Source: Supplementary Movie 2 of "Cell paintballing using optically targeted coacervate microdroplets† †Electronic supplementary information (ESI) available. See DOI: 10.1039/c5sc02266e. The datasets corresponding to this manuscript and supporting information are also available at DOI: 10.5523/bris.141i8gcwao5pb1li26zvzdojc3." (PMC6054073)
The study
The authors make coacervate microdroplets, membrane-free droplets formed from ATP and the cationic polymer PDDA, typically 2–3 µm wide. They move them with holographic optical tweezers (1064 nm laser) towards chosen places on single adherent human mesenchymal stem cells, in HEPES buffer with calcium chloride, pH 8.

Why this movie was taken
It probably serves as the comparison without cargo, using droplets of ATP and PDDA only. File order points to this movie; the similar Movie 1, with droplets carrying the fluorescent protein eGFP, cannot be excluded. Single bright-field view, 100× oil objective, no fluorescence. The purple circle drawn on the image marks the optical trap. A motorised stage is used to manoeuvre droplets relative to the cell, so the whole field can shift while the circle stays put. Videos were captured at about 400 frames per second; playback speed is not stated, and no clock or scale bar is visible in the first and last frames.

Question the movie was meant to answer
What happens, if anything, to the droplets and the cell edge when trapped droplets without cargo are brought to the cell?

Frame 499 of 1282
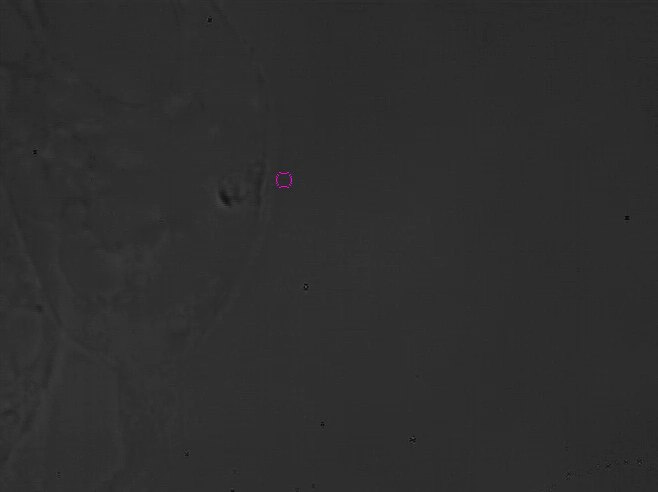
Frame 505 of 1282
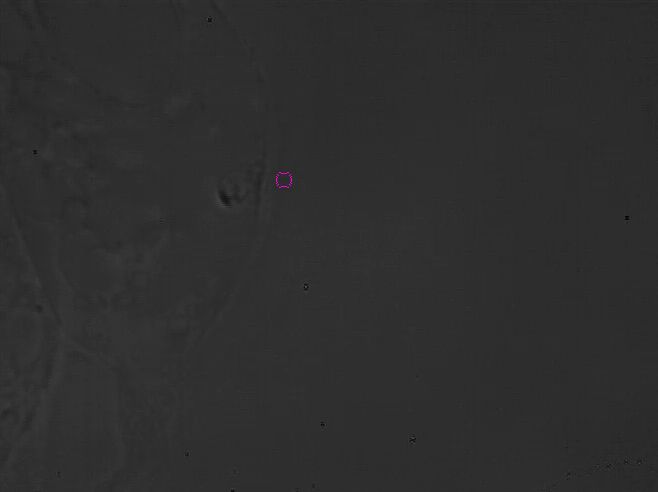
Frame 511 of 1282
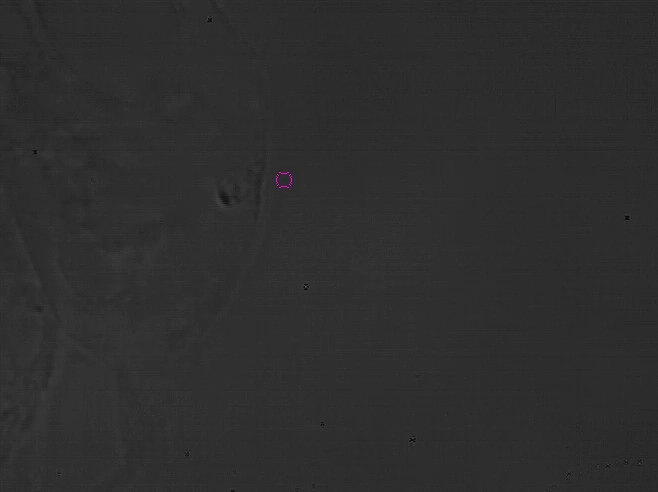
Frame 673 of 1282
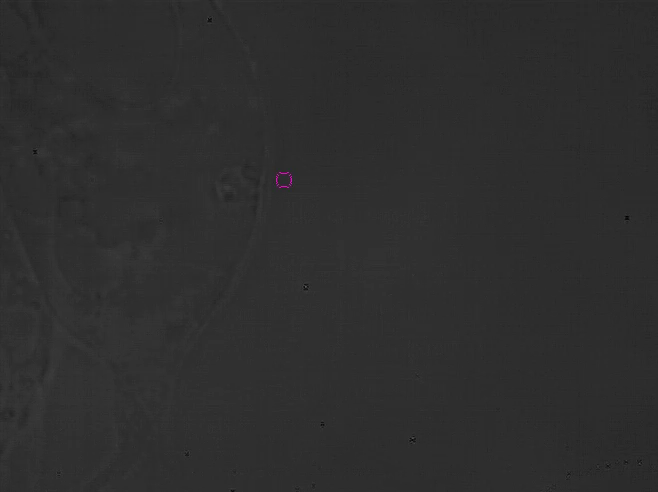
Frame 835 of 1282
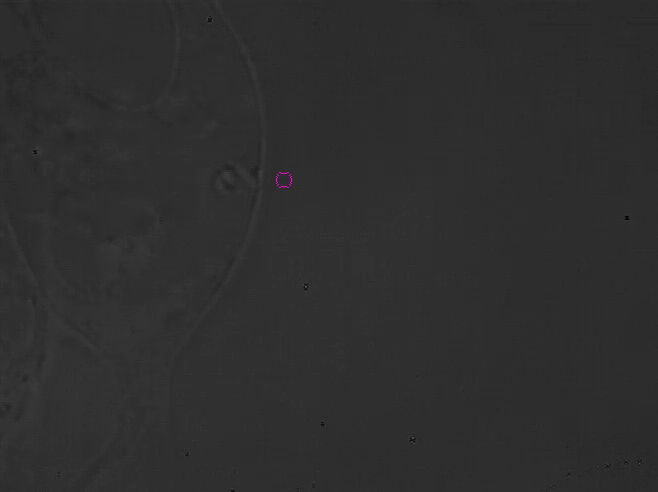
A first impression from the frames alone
The captured droplet changes from a single crescent to a many-spotted cluster and never regains the crescent. Frames: after contact the droplet is one body with a strong dark inner crescent until about frame 511. Between about 511 and 585 the crescent breaks up. From then on the material is mottled, briefly ringed (about 804-877), multi-spotted, blurred (about 1096-1105), then spotted again with sharp dark dots (1205-1279). Focus clearly changes, as margin and nuclear contrast show, and it explains individual reversals. However, a simple return through focus should bring back the crescent at some point, and none of the sampled frames show it. Established: coacervates can form internal vacuoles when composition, salt or polymer partners change. Inference: exchange of PDDA or ATP with the glycocalyx or cell proteins may make the droplet vacuolate or break into subdroplets tens to hundreds of frames after capture. This would be a delayed change in material state, separate from the capture.

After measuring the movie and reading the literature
A stuck droplet looks compartmented; focus exaggerates it
In one droplet delivered to a stem cell, the inside begins to look uneven within tens of frames of contact and ends as a many-lobed cluster, but the apparent break-up of its dark crescent coincides with the image drifting through focus.

A coacervate is a droplet of concentrated polymer without a skin. Here one droplet of ATP and PDDA is brought to a stem cell and sticks. The first reader saw a crescent turn into a many-spotted cluster and proposed a delayed change of material state. What cannot be tested comes first: there is no z-stack, label, cell-free control or clock, so composition and cause are open, and a Fourier test for pure defocus was inconclusive.

The sequence of appearances is there, in one droplet. Before contact it is a plain disc, even as focus changes. From about frame 100 it acquires a dark crescent around a lighter interior, and by 205-439 it is a ring with an inner tongue, with bubble-like bodies between it and the margin. It then fades, is mottled, and ends as a sharp multi-lobed cluster. Similarity to frame 205 falls from 0.93 at 292 to 0.33 at 1279, no better than mirrored controls.

The timing in the claim is wrong. The break-up at 511-585 falls where nuclear contrast is lowest (near frame 586) and the nuclear edge turns from dark to bright: a focus crossing. The droplet already looked subdivided soon after contact, so there is no evidence for a separate delayed step.

Focus is probably not the whole story. At 1243-1279 the nuclear outline is dark again and best matches frames 166-214, yet the crescent is gone. But the match is rough: the margin beside the droplet scores only 0.27-0.33, many cytoplasm patches score as low as the droplet, and nuclear skew has the opposite sign. Movement of the droplet in depth remains possible.

Across the three movies, 2 of 7 droplets look compartmented. In movie 3 one of three grows an internal bright body from 19 to 60 pixels over frames 186-294, after the trap marks have gone, with nearly constant cell contrast. That measure is focus-sensitive, though: it fell from 41 to 4 pixels during an earlier refocus. In movie 1, all three contacts flatten into lenses.

The paper reports fusion only; Fig. 3d shows a transient structured bleb. The nearest known result is that the same PDDA/ATP droplets become hollow when an added polyanion binds their PDDA. What would be new is the same on a living cell without an added reagent; my searches returned no such case.

I conclude that internal structure is probably real and starts at contact, that the mid-movie break-up is mostly focus, and that vacuoles, membrane wrapping and irregular wetting remain unresolved.

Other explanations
1. Focus or z-movement of an unchanged crescent droplet, about 30%. For: slow focus drift through the movie; contrast minimum near 586; bright patch where the dark crescent was at 700; negative ring-wise correlations 511 to 835 (-0.73, -0.73), as defocus inversion would give; the droplet's local surroundings never re-match. Against: crescent absent at 1204-1279 with the nuclear outline dark again; but the 205 to 1279 Fourier score, 0.45, and the inversion scores both lie inside or at the rotated null, so neither side is proven. 2. Cell response: wrapping, ruffling or vesicles forming part of the cluster, about 35% as a contributor. For: bubble-like bodies along the margin at 205-583 and dark material at the margin at 1168-1279; PDDA/ATP droplets are endocytosed by liposomes. Against: nothing decisive; bright field cannot separate membrane from droplet. 3. Irregular wetting before spreading, about 25%. For: Fig. 3d shows a structured bleb at 8 s that becomes a lens at 20 s. Against: no lens forms here by the last frame. 4. Laser heating, about 10%. Against: the droplet departs from the trap mark from about frame 94; in movie 3 growth follows disappearance of the trap marks. 5. Compression or splice: block noise is present, 11 near-duplicate frame pairs; the droplet change is gradual over many frames.

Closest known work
Nearest: PMC6941959 (opened): the same PDDA/ATP droplets turn into vesicles with an aqueous lumen when an added polyanion (polyoxometalate) complexes surface PDDA, with osmotic changes; same material and kind of end state, but the trigger is added and there is no cell. PMC9306657 (opened): alginate/silk droplets become single-lumen or multi-compartment; other material, no cell. PMC9354246 (opened): PDDA/ATP droplets on liposomes wet and are endocytosed; the passages read describe wetting, not internal compartments. PMC11558145 (opened): peptide coacervates taken up by cells, porous inside and with incipient pores on disassembly; other chemistry, EM. PMC10275875 (opened): enzyme-driven vacuoles in DNA droplets. PMC8894376 (opened): RNA makes hollow condensates. Left as new, if real: compartmenting of PDDA/ATP on a living cell without an added reagent; not returned by searches 17-19, 22-25, 31, 32, 36.

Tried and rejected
Thresholded size and spot counts in movie 2: the mask merges droplet and margin and spot counts are unreliable; dropped. Ring-wise Fourier test for pure defocus: late pairs fall in the rotated null; some automatic centres hit the margin; inconclusive. Inverted-crescent template: negative scores mostly do not beat mirrored nulls. Exact focus match of late and early frames: rejected. Delayed onset at about 511: rejected. Against the movie 3 support: the same bright-area measure was 41 px at frame 152 and fell to 4 at 182 during a focus change, so it is focus-sensitive; from 180 to 280 the cell's own texture match also changed (0.71 to 0.92, droplet 0.61 to 0.97), and there is a frame jump at 238. Real time is unknown, so no rates are given.

